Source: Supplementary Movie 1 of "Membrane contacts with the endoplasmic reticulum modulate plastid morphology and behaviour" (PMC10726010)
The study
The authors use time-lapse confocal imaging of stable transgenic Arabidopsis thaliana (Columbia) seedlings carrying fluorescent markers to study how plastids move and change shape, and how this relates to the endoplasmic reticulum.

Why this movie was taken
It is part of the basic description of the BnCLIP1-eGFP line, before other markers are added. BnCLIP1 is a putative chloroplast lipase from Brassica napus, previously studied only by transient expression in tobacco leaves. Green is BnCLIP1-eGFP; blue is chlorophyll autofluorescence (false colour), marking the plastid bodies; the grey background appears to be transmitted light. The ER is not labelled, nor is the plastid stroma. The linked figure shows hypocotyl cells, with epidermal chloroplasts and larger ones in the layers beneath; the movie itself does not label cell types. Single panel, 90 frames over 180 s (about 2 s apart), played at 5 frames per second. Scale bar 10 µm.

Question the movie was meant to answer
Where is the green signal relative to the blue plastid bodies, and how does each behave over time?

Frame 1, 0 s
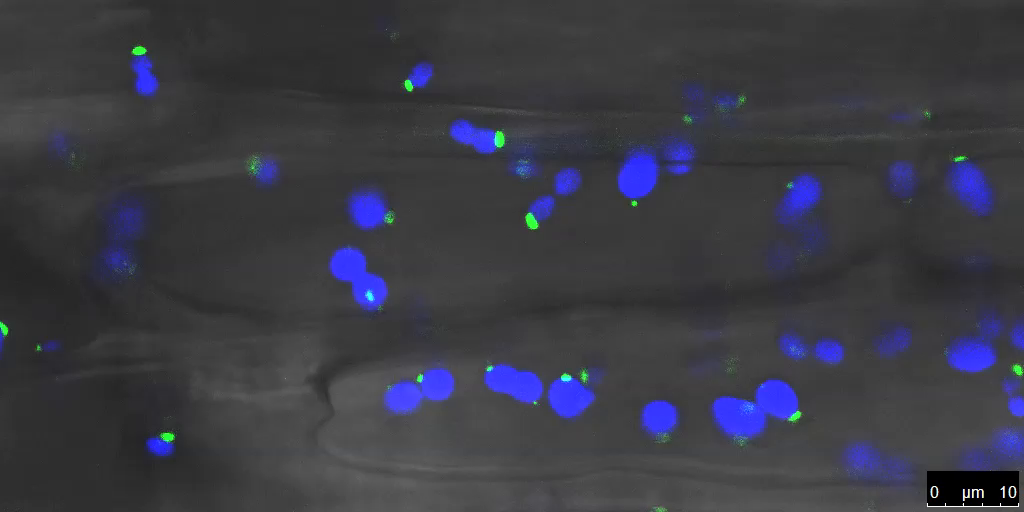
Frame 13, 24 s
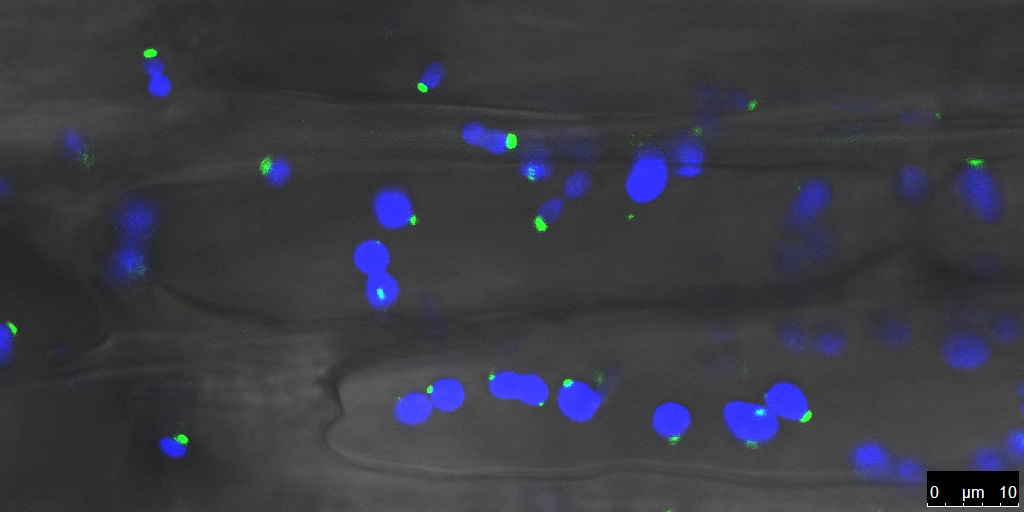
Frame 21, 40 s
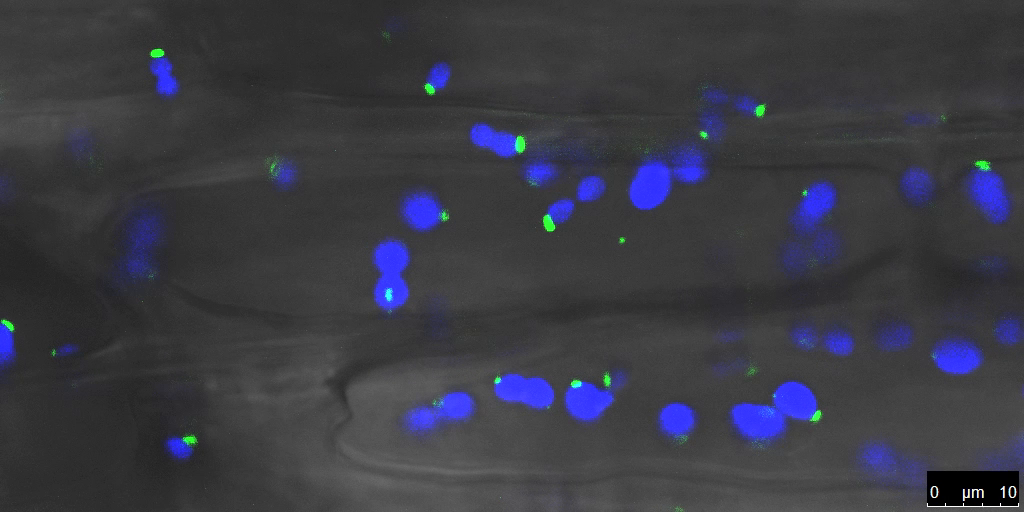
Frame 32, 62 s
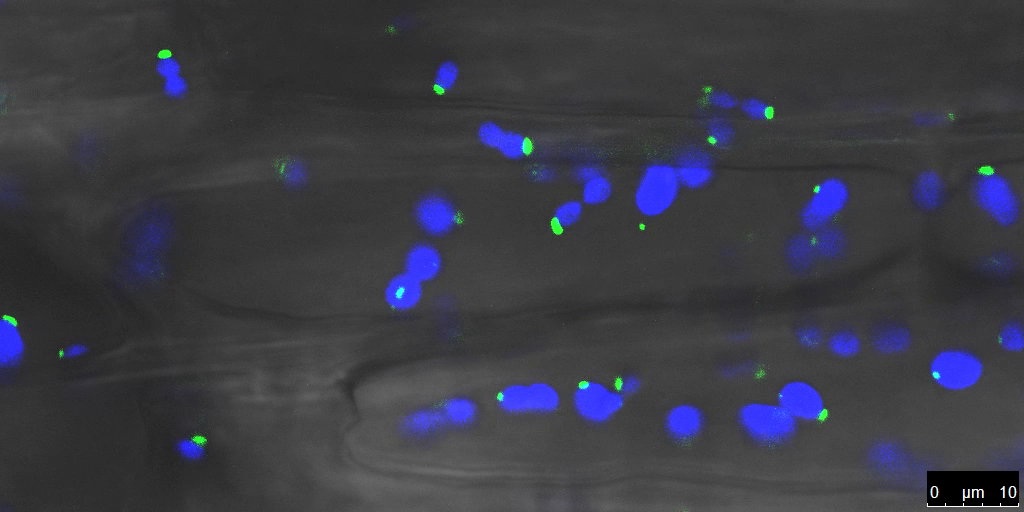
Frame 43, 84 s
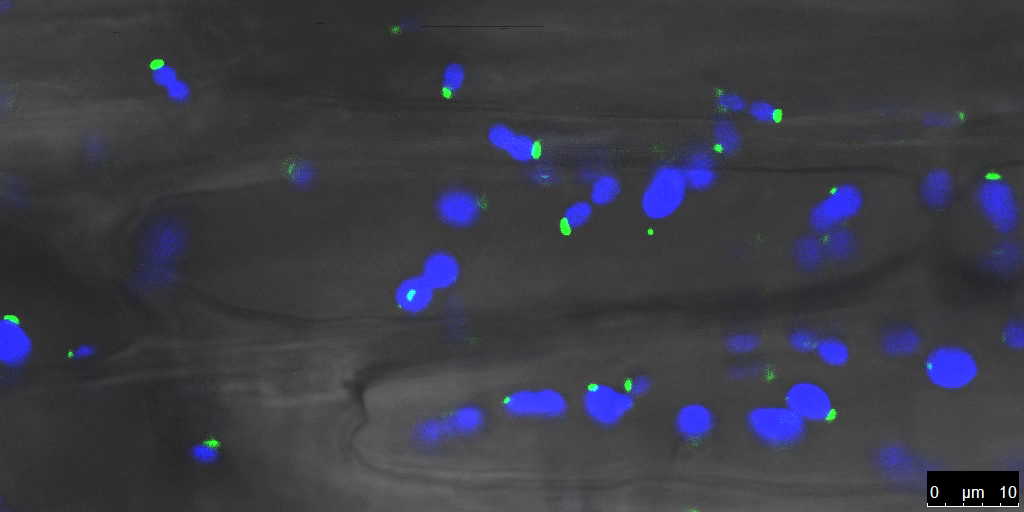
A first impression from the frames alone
A chlorophyll-bearing beak grows into a necked lobe and then separates as a small body. The lobe's history is longer than my note at 152 s implied. At 0 s the chloroplast has only a short pointed beak. From about 82 s the beak lengthens, and by 128-138 s it is a distinct lobe on a neck, roughly 2-3 µm long by eye. A gap opens by about 146-148 s, and the large body backs away and becomes a smooth oval. Beak, neck, gap and rounding would fit unequal fission or budding of a chloroplast within about 2 minutes, possibly with a pull breaking the neck. Normal chloroplast division is usually near mid-body and slower, so this would be unusual. A small plastid hidden behind the large one and sliding out could look the same. A very faint BnCLIP1-eGFP dot seems to sit at the beak tip in some frames (about 50-70 s), which is uncertain.

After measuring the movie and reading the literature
Chloroplast lobe detaches, or a hidden plastid emerges
In one chloroplast a chlorophyll-filled beak lengthens into a lobe and parts as a small body within about two and a half minutes, but the images cannot separate true budding from a small neighbouring plastid being uncovered, which is the simpler reading.

First, what cannot be tested: chlorophyll is clipped, there is one focal plane, and neither stroma nor envelope is fully labelled, so whether the lobe was ever part of the chloroplast cannot be decided here. The evidence is one event in one movie.

The sequence itself is confirmed. A large chloroplast in the lower cell has a short chlorophyll-filled beak at the start; it becomes a distinct lobe by about 100 s; at 146 s a gap opens and a lens-shaped body of about 2.0 x 1.3 µm is left. The faint BnCLIP1 dot at the tip is real: above the same-frame control in 70 of 70 frames from 42 s on, though not detected before, and it stays with the small body after separation.

Growth and pinching are not needed to explain it. From about frame 50 the lobe already has the tip profile of the later free body and shows no narrowing neck until frames 72-73. A round body plus the fixed image of the freed body, clipped as the display is, fits all 15 joined frames tested far better than a body alone. In the later frames, lobes of clearly wrong width or too short fit worse in 6 of 6.

Several measurements go the other way. In the early frames so little is exposed that a shorter lobe fits equally well, so growth before frame 50 is not excluded; a slightly wider lobe fits better in 5 of 10 frames. At one threshold the body loses about as much area as the lobe holds, as fission would predict; at another threshold and over the main emergence it does not, and focus drift makes area unreliable. The gap between the tip and the dim neighbour's patch closes over the movie, so the lobe is not simply parked there.

The final retreat of the large body, about 0.25 µm/s, is within the paper's ordinary plastid speeds. Another pair in the same cell slides into apparent fusion, showing how this display hides boundaries. I therefore favour a separate small plastid being uncovered (about 60%), over the parting of an already constricted plastid (about 18%) and new budding (about 12%).

The source paper does not mention the event; Fig. 1A appears to show the same field with the beak unmarked. Nearest known cases are unequal amyloplast fission and autophagic buds without chlorophyll. Sampled frames of five other movies showed no repeat. An unsaturated z-stack with a stromal marker would decide it.

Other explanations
1. One plastid already constricted into unequal compartments before frame 1, then turned, stretched or snapped: about 18%. For: dumbbell outlines are common in this field; the jump resembles recoil; a thin bridge could hide in clipping; fits the same rigid lobe. Against: no bridge seen after frame 74, though a stroma bridge without chlorophyll would be invisible.

2. Growth and unequal fission or budding within the movie: about 12%. For: continuous outline; body area at threshold 170 drops by about the lobe's area; narrowing at frames 72-73; beak triangular early. Against: from frame 50 the lobe has fixed width and no progressive neck; a fixed-size lobe suffices. No division marker.

3. Focus drift alone: about 8%. For: neighbours defocus, the dim plastid brightens, the dot appears only from frame 22. Against: at frames 73-76 the body really moves and turns.

4. Autophagic budding and others: about 2%. Rubisco-containing buds lack chlorophyll; this lobe is full of it.

Splice or display jump: rejected; neighbours are continuous across frames 70-78.

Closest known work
PMC11376375 (opened in passages; nearest): amyloplasts in wild-type ovule integuments replicate by binary, multiple and stromule-mediated fission with non-central FtsZ rings. Same: unequal plastid separation. Differs: amyloplasts, FtsZ imaged. Left as new if budding were proven: a chlorophyll-bearing chloroplast doing so in minutes.
PMC11542923 (opened in passages): chloroplast buds released within minutes in sugar-starved leaves. Same: timescale and look. Differs: no chlorophyll in buds, autophagic.
PMC5821325 (opened in passages): mini-plastids and proposed budding or stromule breakage in division mutants. Differs: mutants.
PMC10726010 (source, opened): same movie; does not report the event.
PMC4593956, PMC6974557: abstracts in search only; plastid shape variation in minE and parc6 epidermis.
Appressed plastids parting is ordinary movement (established knowledge); I found no paper devoted to it.

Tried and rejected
Chlorophyll conservation: impossible, blue is clipped. Projected area: results depend on threshold and start frame, and the control plastid varies more than twofold with focus. Simple segmentation: merges with the left neighbour. Several reference tracks failed to lock on and transmitted-light drift is noisy, so drift-corrected speeds are not used. The template model cannot test early growth or detect a bridge hidden under the body. An earlier version of this report said the body did not shrink during growth; that held only from the defocused frame 46 and is withdrawn.

